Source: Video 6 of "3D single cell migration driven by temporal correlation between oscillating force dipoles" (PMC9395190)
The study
The authors film single fibroblasts inside a soft, elastic three-dimensional matrix made by other fibroblasts (cell-derived matrix, rich in fibronectin). They follow proteins of the force-generating and adhesion machinery together with displacement of the surrounding matrix, to ask how such cells move.

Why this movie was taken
It is part of the basic description of cells in this matrix, and follows myosin over time in one cell. The cell is most likely an NIH3T3 mouse fibroblast, with no drug treatment mentioned. The single grey channel is fluorescent myosin, brighter where there is more signal; it is probably mCherry-tagged myosin regulatory light chain, as the matching figure is labelled myosin-mCherry, but the caption does not name the construct. The matrix is not labelled in this view. One panel; the printed clock is in mm:ss and runs from 00:00 to 05:30, with about 12 distinct images, so about 30 s apart. Scale bar 10 µm.

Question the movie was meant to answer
How is myosin distributed in the cell, and does its distribution or the shape of the cell change over these minutes?

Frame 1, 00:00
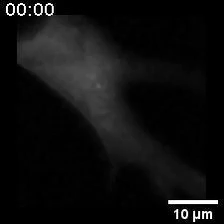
The fibroblast lives inside a soft, fibronectin-rich mesh laid down by other fibroblasts, unlabelled here. It normally grips such fibres through integrin adhesions at the ends of its protrusions and pulls on them with non-muscle myosin II. The motors assemble into short bipolar filaments that slide actin. In other work, phosphorylation of the regulatory light chain, probably the tagged subunit here, promotes this assembly (PMC10770755). Exchange can be slow in stable bundles: in U2OS stress fibres only about a third of myosin IIA was replaced in five minutes (PMC13296757). Local cortical myosin activity in those cells nevertheless changes over minutes (PMC7710677). Five and a half minutes may therefore be enough to see contractile networks build or dissolve, and to see whether cell shape changes with them.

At the start the cell is spread and branched: a broad body tapers into a long extension that forks, with a thin tip about 5 µm long as one branch, and a fainter arm leaves the side. The body's long margin curves smoothly inward, as expected if cortical tension pulls between anchored points, though a still image cannot prove load. Myosin is mostly diffuse, strongest in the body and weak in the arms, with one or two small bright spots in the central body and no clear stress fibres. Much of that gradient may simply reflect cell thickness. The spots could be local myosin clusters or probe aggregates; their persistence will help distinguish these. Direction of migration cannot yet be told.

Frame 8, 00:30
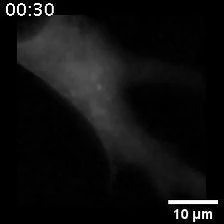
The fibroblast holds its shape over these thirty seconds: its long inward-curving margin, side arm, forked extension and the notch at the body end all stay in place. This fits a cell whose contractile pull is balanced by its grip on the matrix, though a cell pulling very little would look the same over so short a time.

Inside, myosin is slightly redistributed. The sharper central spot persists with little loss almost where it was, while its neighbour becomes less distinct. A broad, faint patch becomes clearer where the body narrows into the extension, brightening by about 13% while the cell as a whole gains about 5%. Exchange of myosin between filaments and the soluble pool could do this, as could cytoplasm shifting through the focal plane; no cable or dense contractile network has formed. Persistence of the spot argues against camera noise but does not separate a stable myosin cluster from a probe aggregate.

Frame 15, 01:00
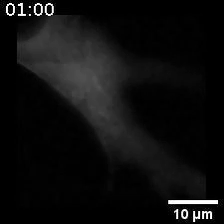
The fibroblast still holds its shape, while myosin inside the body keeps rearranging on a small scale. The compact central spot has lost nearly half its contrast; a weak peak remains in the same place, now at the extension-side end of a short, faint oblique streak that runs toward the body end. Myosin filaments could have partly dispersed or been drawn out along actin within thirty seconds. The fixed position still allows a stable cluster that is shedding filaments. An aggregate slipping out of focus would also weaken, and the whole cell has dimmed by about 7%, so some of the loss may be optical. The streak is too faint to call a stress fibre.

The broad myosin-rich zone remains in the central body and reaches toward the extension, with no strong enrichment along the inward-curving margin or in the arms. If the cell is pulling on the matrix, it does so here without obvious thick myosin cables.

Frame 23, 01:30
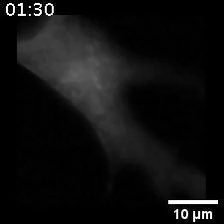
Myosin is becoming more concentrated and uneven in the central body while the fibroblast keeps its outline. The whole body has brightened by roughly a tenth, which may be partly optical, but a broad central patch now stands out further above its surroundings. The faint oblique streak from 01:00 is still in about the same place but clearer, now edging the patch on the side-arm side, with fainter irregular signal continuing beyond it toward the body end. The signal where the body narrows toward the extension is slightly weaker despite the general gain.

Recruitment of soluble myosin into filaments on an internal actin network could do this, as could myosin-driven flow drawing such a network inward. A small focus shift or the cell thickening there would look similar, and no inward movement can be traced. The streak's persistence favours an organised structure over momentary noise, though it is short and irregular, not a stress fibre.

The inward-curving margin shows no clear enrichment or movement. The side arm brightens at its base but dims slightly farther out, too little to call withdrawal, so any added contractility has not yet clearly changed cell shape.

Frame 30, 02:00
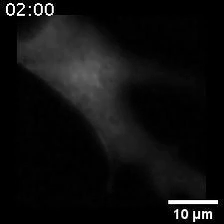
The fibroblast keeps concentrating myosin in the central body while fine structure inside it is remodelled. The patch stays in place and gains even though the cell as a whole is about 5% dimmer, and it looks more compact, with two or three small brighter foci; at least one lies where a brighter point was already visible at 01:30. The streak ends at nearly the same point but is shorter, and its irregular continuation toward the body end has faded. Filaments exchanging on a persistent actin network would give this pattern of a stable region with changing detail. Steady inward flow is less supported, since the patch and streak tip have hardly shifted, though thirty-second sampling could miss it. Persistence also makes a one-frame focus change unlikely.

A thin myosin-rich line, about 3-4 µm long, has become clearer along the inward-curving margin near the fork. Actin arcs line such concave edges in other cells (PMC8391736), so this is probably a weak cortical actomyosin strand.

The side arm is narrowing: its notch-facing edge has drawn in by about 1 µm midway along and its signal has dropped. Thinning or slight withdrawal would explain this, as would that edge leaving focus. The body margin and forked extension hold, so the cell shows no whole-body contraction.

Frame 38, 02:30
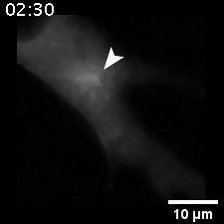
The fibroblast has now gathered myosin into a denser structure in the central body: the patch and its separate foci have given way to a brighter bar 4-5 µm long and about 2 µm wide, close to where the foci lay, and the authors' arrowhead points to this region. Its peak stands about 1.9 times above the surrounding cytoplasm, against 1.6 at 02:00. Probably more myosin filaments have assembled on the local actin network, or the network has contracted and packed existing ones together. Only the strip of body between the bar and the margin on the side-arm side dims, by about a tenth, so nearby gathering may contribute, while the body end and the base of the extension brighten. The old streak's tip still marks the bar's side-arm end, so this looks like condensation in place rather than the arrival of a new structure. The cell edge is no less sharp, which makes defocus a poor explanation.

The side arm keeps thinning: halfway along, it is now about 2.5 µm wide, against 4-5 µm at the start, and its signal has roughly halved. Its narrowing alongside central condensation may mean cytoplasm or myosin is being withdrawn, but nothing shows that one causes the other. The body margin, inward-curving margin and forked extension with its thin tip hold, so the cell is not collapsing as a whole.

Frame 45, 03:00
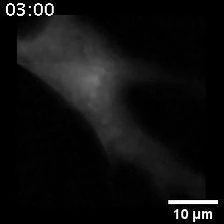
The fibroblast keeps its myosin focus in the central body, but the bar has shortened into a compact spot about 2-3 µm across inside a broad myosin-rich zone, which is a little brighter toward the extension. The spot sits at the bar's old side-arm end, while the rest of the bar has blended into its surroundings. The network may have contracted toward that end, or filaments at the other end may have disassembled while others assembled around the focus. The peak is already slightly lower relative to the surrounding cytoplasm than at 02:30, so condensation has probably passed its maximum.

The side arm is a little brighter than at 02:30 but stays about half its starting width, so its thinning has not reversed; the body margin beside it has not moved appreciably. The thin tip below the fork has faded abruptly, to less than half its signal at 02:30 and patchy toward its end. It may be withdrawing, although a structure so thin could also tilt out of focus. The inward-curving margin and main extension hold, so the cell shows no contraction as a whole.

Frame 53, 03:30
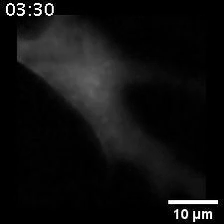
The fibroblast is loosening its central myosin focus. The compact spot has dimmed and lost its crisp side-arm edge, leaving a broader patch with a weaker peak in nearly the same place and a short, faint tail toward the extension, where a smaller focus lay at 03:00. Some filaments have probably disassembled or spread along the actin network after the condensation at 02:30-03:00. The peak fades in place instead of travelling, which favours local turnover or relaxation over transport, and a rigid probe aggregate becomes less likely. Defocus alone could soften the spot, but the inward-curving margin stays sharp, so the whole cell has not simply blurred.

Shape now changes slightly. The thin tip below the fork is reduced to a faint stub, its outer half lost, so the fading at 03:00 continues and withdrawal becomes more likely. The inward-curving margin has shifted outward by about 0.2-0.4 µm near the fork and inward by about 0.2 µm near the body end, and the notch edge has moved a few tenths of a micrometre into the body. Release of a pull at the tip could let the margin straighten this way; a small tilt or shift of the whole cell could do the same. The side arm stays thin and the main extension holds.

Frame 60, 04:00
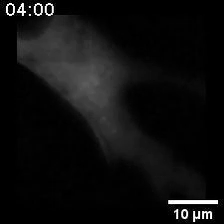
The fibroblast's central myosin focus keeps loosening. The peak has dimmed again and broken into a few weak foci within the same broad patch, the strongest about 1.5-2 µm farther from the side arm. With several foci of similar strength, that shift can reflect uneven loss of filaments as easily as movement of the network. Dispersal over two intervals fits disassembly or relaxation after the condensation at 02:30-03:00, and makes a rigid probe aggregate still less likely.

Where the body narrows into the extension, two small myosin foci now stand out. One was already present at 03:00-03:30, so this is partly strengthening of an existing cluster; new filaments may be assembling there. The thin line along the inward-curving margin near the fork is also at its clearest so far, about a tenth brighter than the cytoplasm just inside, as a cortical actomyosin strand would be. Nothing visibly travels from the centre to these sites, so transfer between them is only a guess.

The thin tip below the fork is gone, leaving a sharp, pointed corner. Near this corner the margin now lies 0.3-0.5 µm outside its 03:00 position. This continues the change at 03:30 and is what withdrawal of an anchored tip could produce, though adhesion was not imaged. The main extension holds and the side arm stays thin.

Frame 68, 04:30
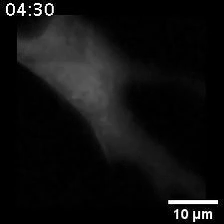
The fibroblast has now dispersed its central myosin focus almost completely. The weak foci of 04:00 have merged into a smoother, more even zone, which is brighter over a wider area and spreads toward the body end and the inward-curving margin. This is the third interval of loosening, and fits clustered filaments disassembling or spreading through the actin network. Dispersal alone would not brighten the visible cell by about 9%, so thickening, entry of material from beyond the field, or a focus or illumination change probably contributes.

A short myosin streak, about 1 µm long, now stands out at the zone's edge near the inward-curving margin. It may be a new local cluster, but one frame cannot establish that. Of the two foci where the body narrows, the one nearer the body persists almost undimmed, which supports a real cluster, while the farther one has dulled.

The outline holds from 04:00: the pointed corner where the tip was lost has not moved, the inward-curving margin and main extension stay put, and the side arm is still thin but no fainter. Myosin has thus gathered and dispersed without visible whole-cell contraction, although the small tip was lost as it dispersed.

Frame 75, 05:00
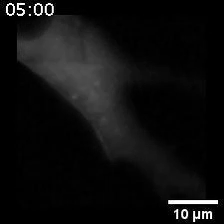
The fibroblast is back to small, separate myosin foci on a dimmer central background, after the smoother, brighter zone of 04:30. The short streak near the inward-curving margin persists in the same place as a more compact spot, so it is a real local structure, probably a small myosin cluster, though a probe aggregate remains possible. A second small focus has appeared near the zone's side-arm edge, within about 1 µm of the spot seen at the start. The focus where the body narrows is as distinct as before, and the thin line along the margin near the fork is still present. Filaments may be assembling at several sites on the actin network, including the cortex, but nothing is rebuilding the dense structure of 02:30-03:00.

The central zone has lost about a tenth of its signal within thirty seconds, while the body end keeps its brightness. That makes lasting recruitment of myosin to the centre unlikely; a focus or thickness change, or a modest shift of myosin toward the body end, would fit.

The inward-curving margin, corner and main extension hold, and the side arm stays faint, so local myosin remodelling again occurs without clear whole-cell contraction.

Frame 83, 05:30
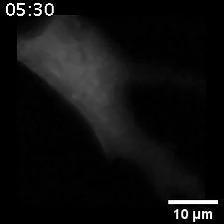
The fibroblast's myosin has become more even and mottled again. The side-arm focus has lost its sharp peak, the one where the body narrows is barely traceable, and the spot near the inward-curving margin is weaker but still in place. That spot has now lasted three frames, so it probably marks a small myosin cluster, though an aggregate going out of focus could also dim. A short streak, about 2 µm long, has emerged farther along that margin toward the body end. The body signal has brightened toward the body end while the base of the extension has dimmed by about a sixth; myosin or cytoplasm may be shifting toward the body, but thickness or focus could do this too.

The fork's corner has drawn back toward the body by about 1 µm, blunting its point, so the site that lost its thin tip may now be retracting. The side arm is slightly brighter than at 05:00 but remains thinner and fainter than at the start. The body margin between the notch and side arm has not moved measurably.

Over the movie, myosin stays richest in the body, condenses at 02:30-03:00 and disperses. The side arm thins during condensation and the fork's tip is lost during dispersal, while the main outline holds within about half a micrometre along the long margin. Local remodelling thus occurs without visible whole-cell contraction; matrix pulling was not measured here.

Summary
A fibroblast in soft matrix pulls through myosin II filaments that slide actin against integrin-held fibres; other work shows slow exchange in stable stress fibres (PMC13296757) but local myosin activity changing over minutes (PMC7710677). Here myosin stays richest in the body and weak in the arms throughout. A small spot at 00:00 loses contrast by 01:00, as a short streak forms at its position, and a broad central patch builds by 01:30. Myosin then condenses into a bar 4-5 µm long at 02:30 and a compact spot at 03:00, probably by filament assembly or local network contraction. Its peak rises from about 1.4 to 1.9 times the surrounding signal, falls to 1.5 by 03:30 and is nearly gone at 04:30; by 05:30 the body is evenly mottled. Small foci come and go elsewhere, and a faint myosin-rich line lies along the inward-curving margin near the fork, clearest at 02:00 and from 04:00.

The main outline holds, but the edges change locally. The side arm narrows from about 4-5 to 2-3 µm between 01:30 and 02:30. The thin tip below the fork, about 5 µm long, fades at 03:00 and is gone by 04:00, and its corner draws back at 05:30, ending about 1-2 µm nearer the body than at the start. The cell also continues beyond the field, so its true ends are unseen.

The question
The movie answers partly. Myosin is concentrated in the body, without thick stress fibres, and its distribution changes: 01:30, 02:30 and 03:00 show it gathering centrally, and 03:30 to 04:30 show it dispersing. Relative to its surroundings the peak rises and falls while total signal varies by only several per cent, so overall brightness does not explain it. The evidence is one condensation in one cell, so it cannot establish a repeating rhythm. Shape changes little: the side arm thins, the tip is lost, and the long margin shifts by half a micrometre or less, outward near the fork and slightly inward near the body end. Whether central condensation drives these changes is unresolved, because focus and thickness also vary and the cell is cropped. Without matrix displacement in this view, force and migration cannot be judged.

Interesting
First, the condensation builds and dissolves in place over about three minutes, as a local contractile pulse might; in U2OS cells with raised GEF-H1 activity, Rho and myosin pulse at the cortex on a scale of minutes (PMC7710677). I am fairly sure the clustering is real, less sure it contracts. Imaging myosin with actin, a volume marker and matrix displacement every few seconds, with and without ROCK inhibition, would test this.

Second, the tip disappears just after the condensation peaks, and the margin beside it moves outward by 0.3-0.5 µm over the same minute. The fibroblast may have released a weak adhesion, letting a pulled edge relax. Confidence is moderate for the loss and corner movement, low for the cause, since a slight tilt of the cell could mimic it. Z-stacks with paxillin and labelled fibronectin would show detachment.

Third, the side arm and extension are dimmer at 05:30 than at the start while the body is slightly brighter and the total signal has not fallen, so bleaching cannot explain it. Myosin or cytoplasm may be shifting toward the body; confidence is low, because arms can leave focus. Ratio imaging against soluble fluorescent protein, or photoactivating myosin in an arm, would separate these.

